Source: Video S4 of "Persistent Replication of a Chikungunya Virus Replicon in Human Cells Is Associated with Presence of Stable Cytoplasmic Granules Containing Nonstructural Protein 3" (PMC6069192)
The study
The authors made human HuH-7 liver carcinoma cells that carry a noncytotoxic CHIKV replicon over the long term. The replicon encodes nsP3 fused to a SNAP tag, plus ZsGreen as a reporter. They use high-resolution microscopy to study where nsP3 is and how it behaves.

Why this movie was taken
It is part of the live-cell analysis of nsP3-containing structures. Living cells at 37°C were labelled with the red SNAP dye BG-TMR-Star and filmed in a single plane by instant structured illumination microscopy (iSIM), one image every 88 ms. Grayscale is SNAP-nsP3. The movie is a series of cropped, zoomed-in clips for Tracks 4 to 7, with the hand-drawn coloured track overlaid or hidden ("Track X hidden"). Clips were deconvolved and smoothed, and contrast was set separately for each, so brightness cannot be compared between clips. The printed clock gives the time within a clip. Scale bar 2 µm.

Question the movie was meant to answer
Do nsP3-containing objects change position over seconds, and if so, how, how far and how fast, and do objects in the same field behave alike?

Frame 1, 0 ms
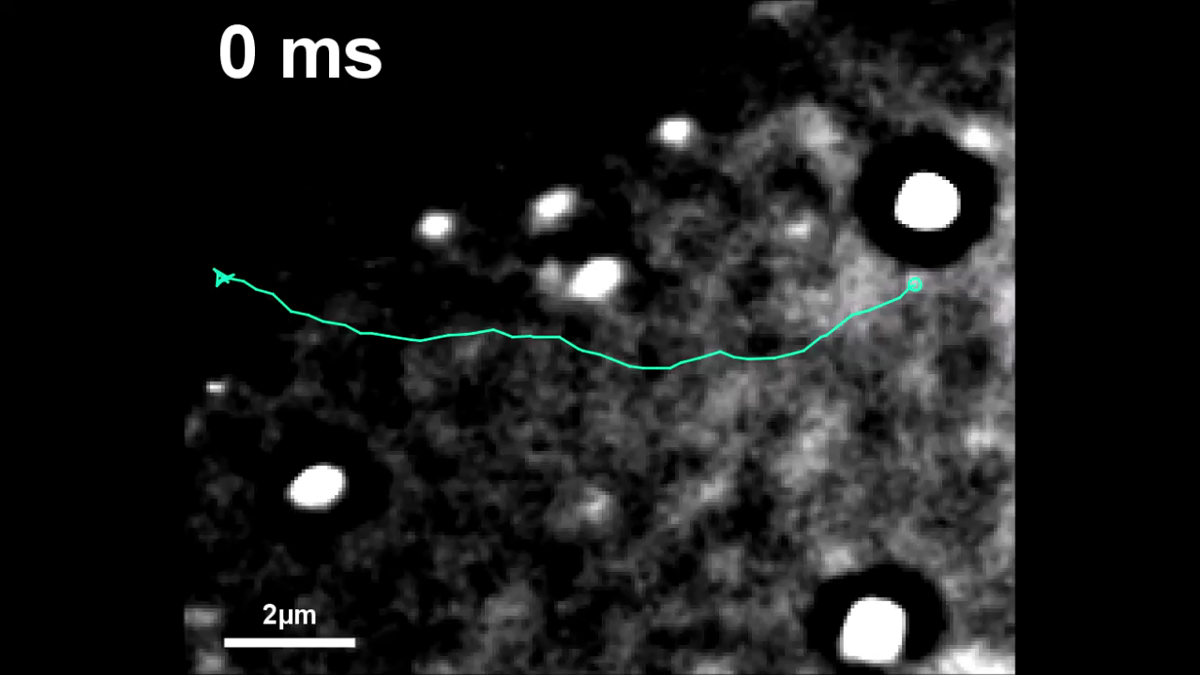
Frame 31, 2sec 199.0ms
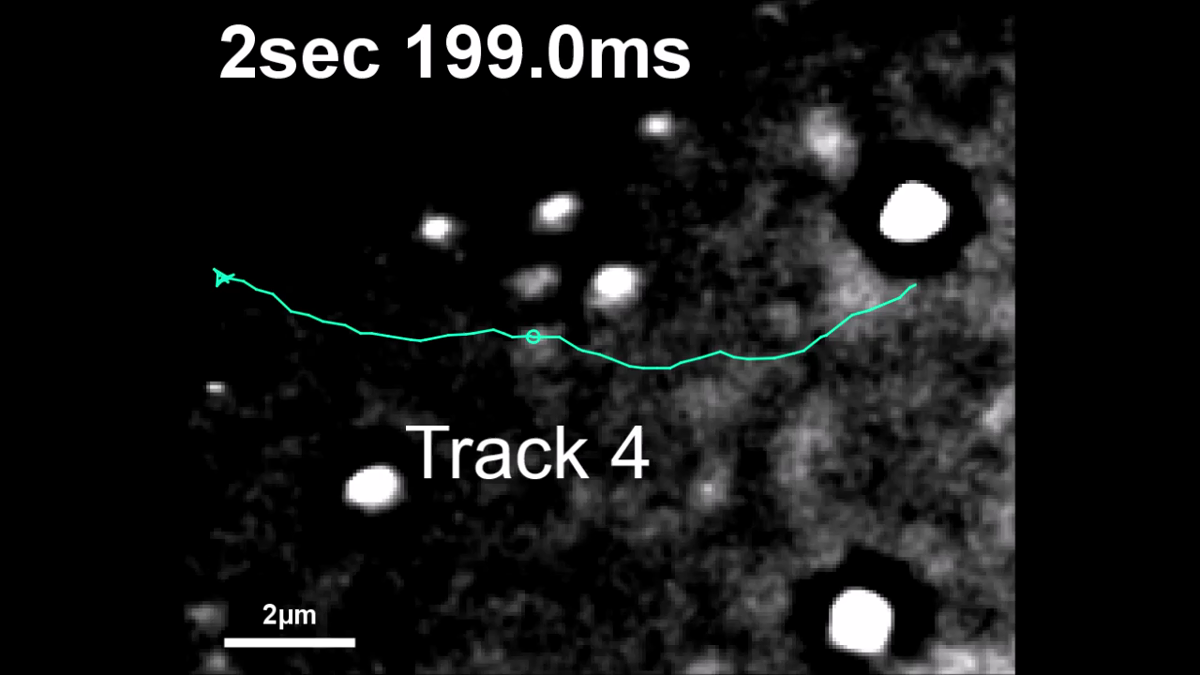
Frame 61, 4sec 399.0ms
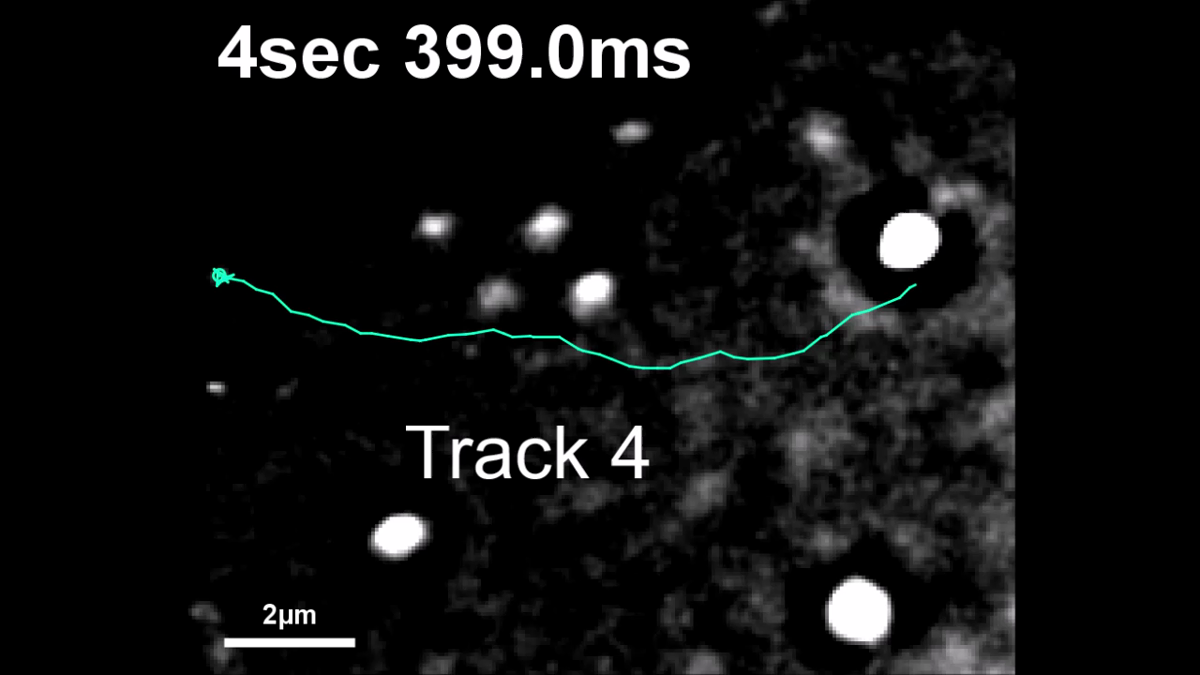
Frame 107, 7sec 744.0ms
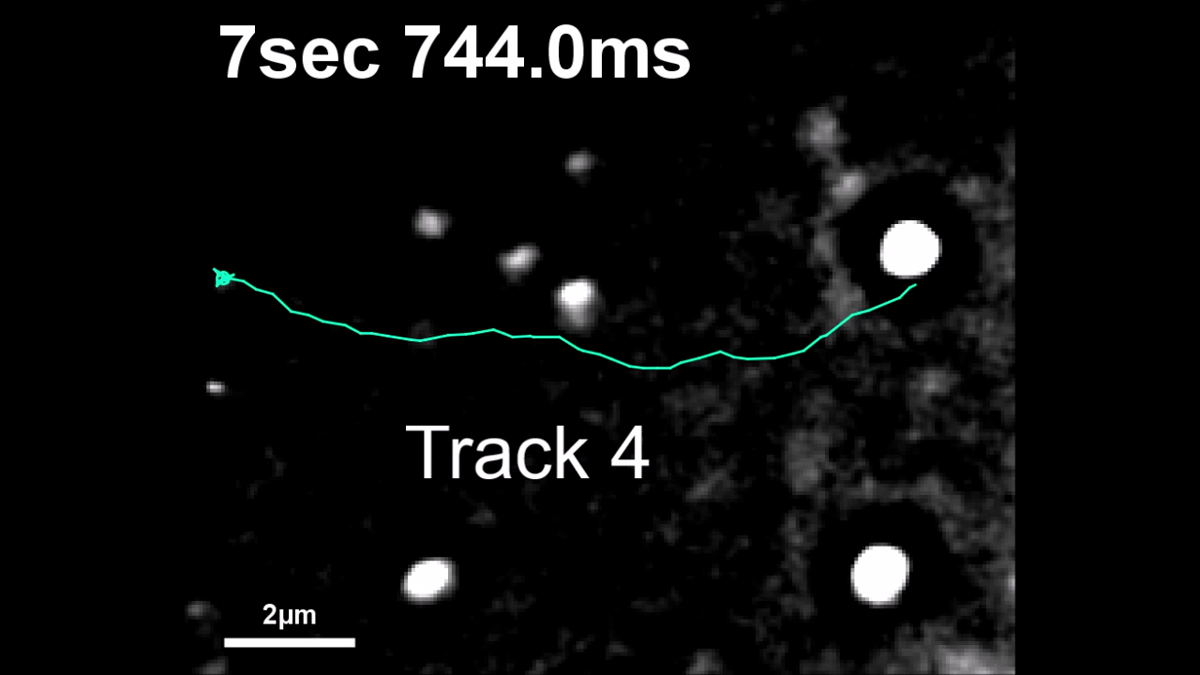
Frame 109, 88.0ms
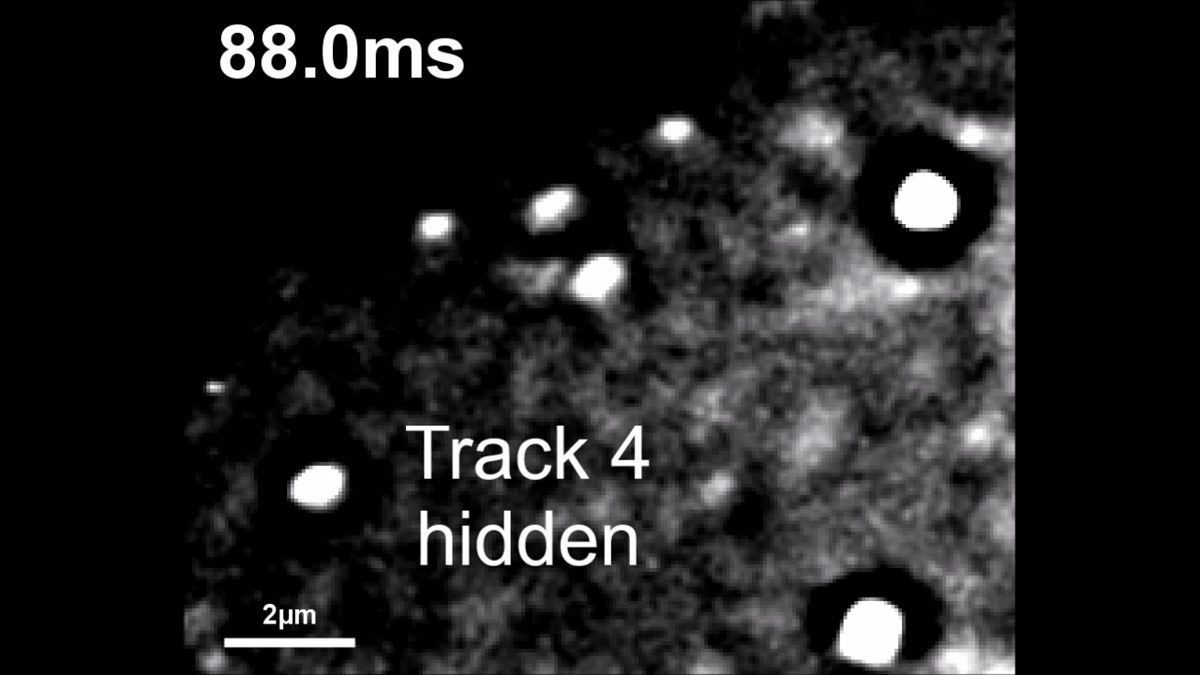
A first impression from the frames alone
A roughly 11 µm near-straight run at 2-3 µm/s that stops from full speed. Seen: in the uncovered replay the punctum itself can be followed intermittently along the route. It stops near 4.1 s and stays within about 0.2 µm for more than 3 s, while close neighbours are not swept along. Known: sustained speeds of this order suit microtubule motors and are toward the fast end for them. Inference: this small nsP3 object may be attached to a vesicle or other motor-bearing cargo rather than move as a bare granule. The abrupt halt suggests filament end, capture or motor loss. Only one such run is shown, and part of it is nearly lost in the cytoplasmic signal.

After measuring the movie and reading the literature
Viral protein speck sprints, then stops dead
One small speck containing a chikungunya virus protein, of ten tracked, crossed about 10 micrometres of a living cell in four seconds at 2.4 to 3.6 micrometres per second, then stopped without slowing and stayed put for over three seconds; what carried it was not tested.

First, what cannot be tested: this cell has no microtubule, membrane or motor marker and no drug treatment, so what moved the spot and why it stopped are inference. Seen in one spot, and in 1 of 10 iSIM tracks, is a long fast run; 2 of 10 show a run of over 5 µm followed by a park of over 3 s.

A faint nsP3 spot leaves the side of a large nsP3 body and travels to the outer cell. In the replay without the drawn track, brightness along the route gives one unbroken oblique ridge that turns vertical at the end. Its line score is 17.4, against at most 5.8 on eight control routes. Mean speed is 2.70 µm/s, path about 11 µm, net about 10.4 µm. It reaches 11.47 µm at 4.14 s and does not advance after; it did not slow beforehand. It then stays within 0.17 µm of its mean, at a place that was dark before it came. Six of six usable neighbours moved only 0.03-0.17 µm as it passed, so flow and drift fail.

Several measurements limit the claim. Speed is not constant: a cubic fits better than a line, and 0.4 s windows range from 2.4 to 3.6 µm/s. One early step is zero and the first 0.3 s is ambiguous. After the halt there is a slight backward shift. My search stayed near the authors' track. Track 1 is slower and does not park; Track 8 parks but runs at about 0.5-1.4 µm/s.

The first reader's explanation is reasonable but untested. A microtubule motor is the usual cause of such a run (established knowledge), though this is faster and longer than average human dynein-dynactin, 1.2 µm/s and 2.8 µm. A membrane carrier is favoured because other nsP3 spots travel with membrane in TIRF. Filament end, capture and motor loss cannot be separated.

The source paper has the core: Table 2 lists Track 4 with net 10.58 µm, Fig. 6A draws it, and the text describes fast linear movement and membrane cotrafficking and recalls nocodazole-sensitive movement in SFV. The SFV paper itself could not be opened. G3BP1 granules riding lysosomes are a non-viral precedent. I add a speed-time profile, the halt without slowing, and a doubt about the 5.9 µm/s peak, which may be one hand-click step. This confirms reported transport; it is not a new finding. Nocodazole with labelled microtubules and a membrane marker would decide the mechanism.

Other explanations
(a) Different spots linked by hand. Against: continuous ridge above all 8 control routes, dark end point before arrival. For: first 0.3 s is ambiguous and my search used the authors' track. 0.02.
(b) Flow, cell movement or drift. Against: 6 of 6 usable neighbours move 0.03-0.17 µm while the spot moves about 3.5 µm. 0.01.
(c) Bare nsP3-G3BP granule bound directly to a motor. Not excluded; no membrane marker. 0.25.
(d) Actin or myosin transport. Speed and length make it unlikely (established knowledge); the source describes actin-like SFV movement as about 2 µm and multidirectional. 0.07.
(e) Apparent stop is really motion in z after arrival. Single plane cannot exclude it, but the spot stays visible for over 3 s within 0.17 µm. 0.05.

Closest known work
Nearest opened: PMC6069192 (source). Same object, track and net distance, membrane cotrafficking in other spots; what is left as new is only the speed-time profile and the halt. 
PMC6890474 (passages): G3BP1 granules ride lysosomes on microtubules, some over 10 µm, blocked by nocodazole; heat-shock granules, no virus. 
PMC13016606 (passages): dynein-dynactin in human cells, 1.2 µm/s and 2.8 µm on average; slower and shorter than Track 4. 
PMC12005498 (motor terms): SFV nsP3 proximity proteome; a microtubule regulator, no motility in the passages returned. 
Spuul et al. 2010, PMC2897599: could not be opened, known only through the source's Discussion: nsP3-positive SFV vesicles, jumps >10 µm, nocodazole-sensitive saltatory movement. It may hold the closest match.

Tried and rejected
'Nearly constant speed', my own earlier reading, rejected: a cubic beats a line. 'Stops within a tenth of a second' widened to about 0.2 s by the sampling. A first neighbour tracker with wrong start coordinates (neighbour lines of) replaced by a check. False jumps in the Track 1 marker distance (a check plot) discarded; checks used. Brightness as a sign of cargo loss or defocus rejected: the clip fades and is saturated. A tiny spot fixed to 0.01 µm may be a pixel artefact and is not counted. TIRF tracks were not measured. Markers of Tracks 5, 6, 9 and 10 were found in only 44-78% of frames.

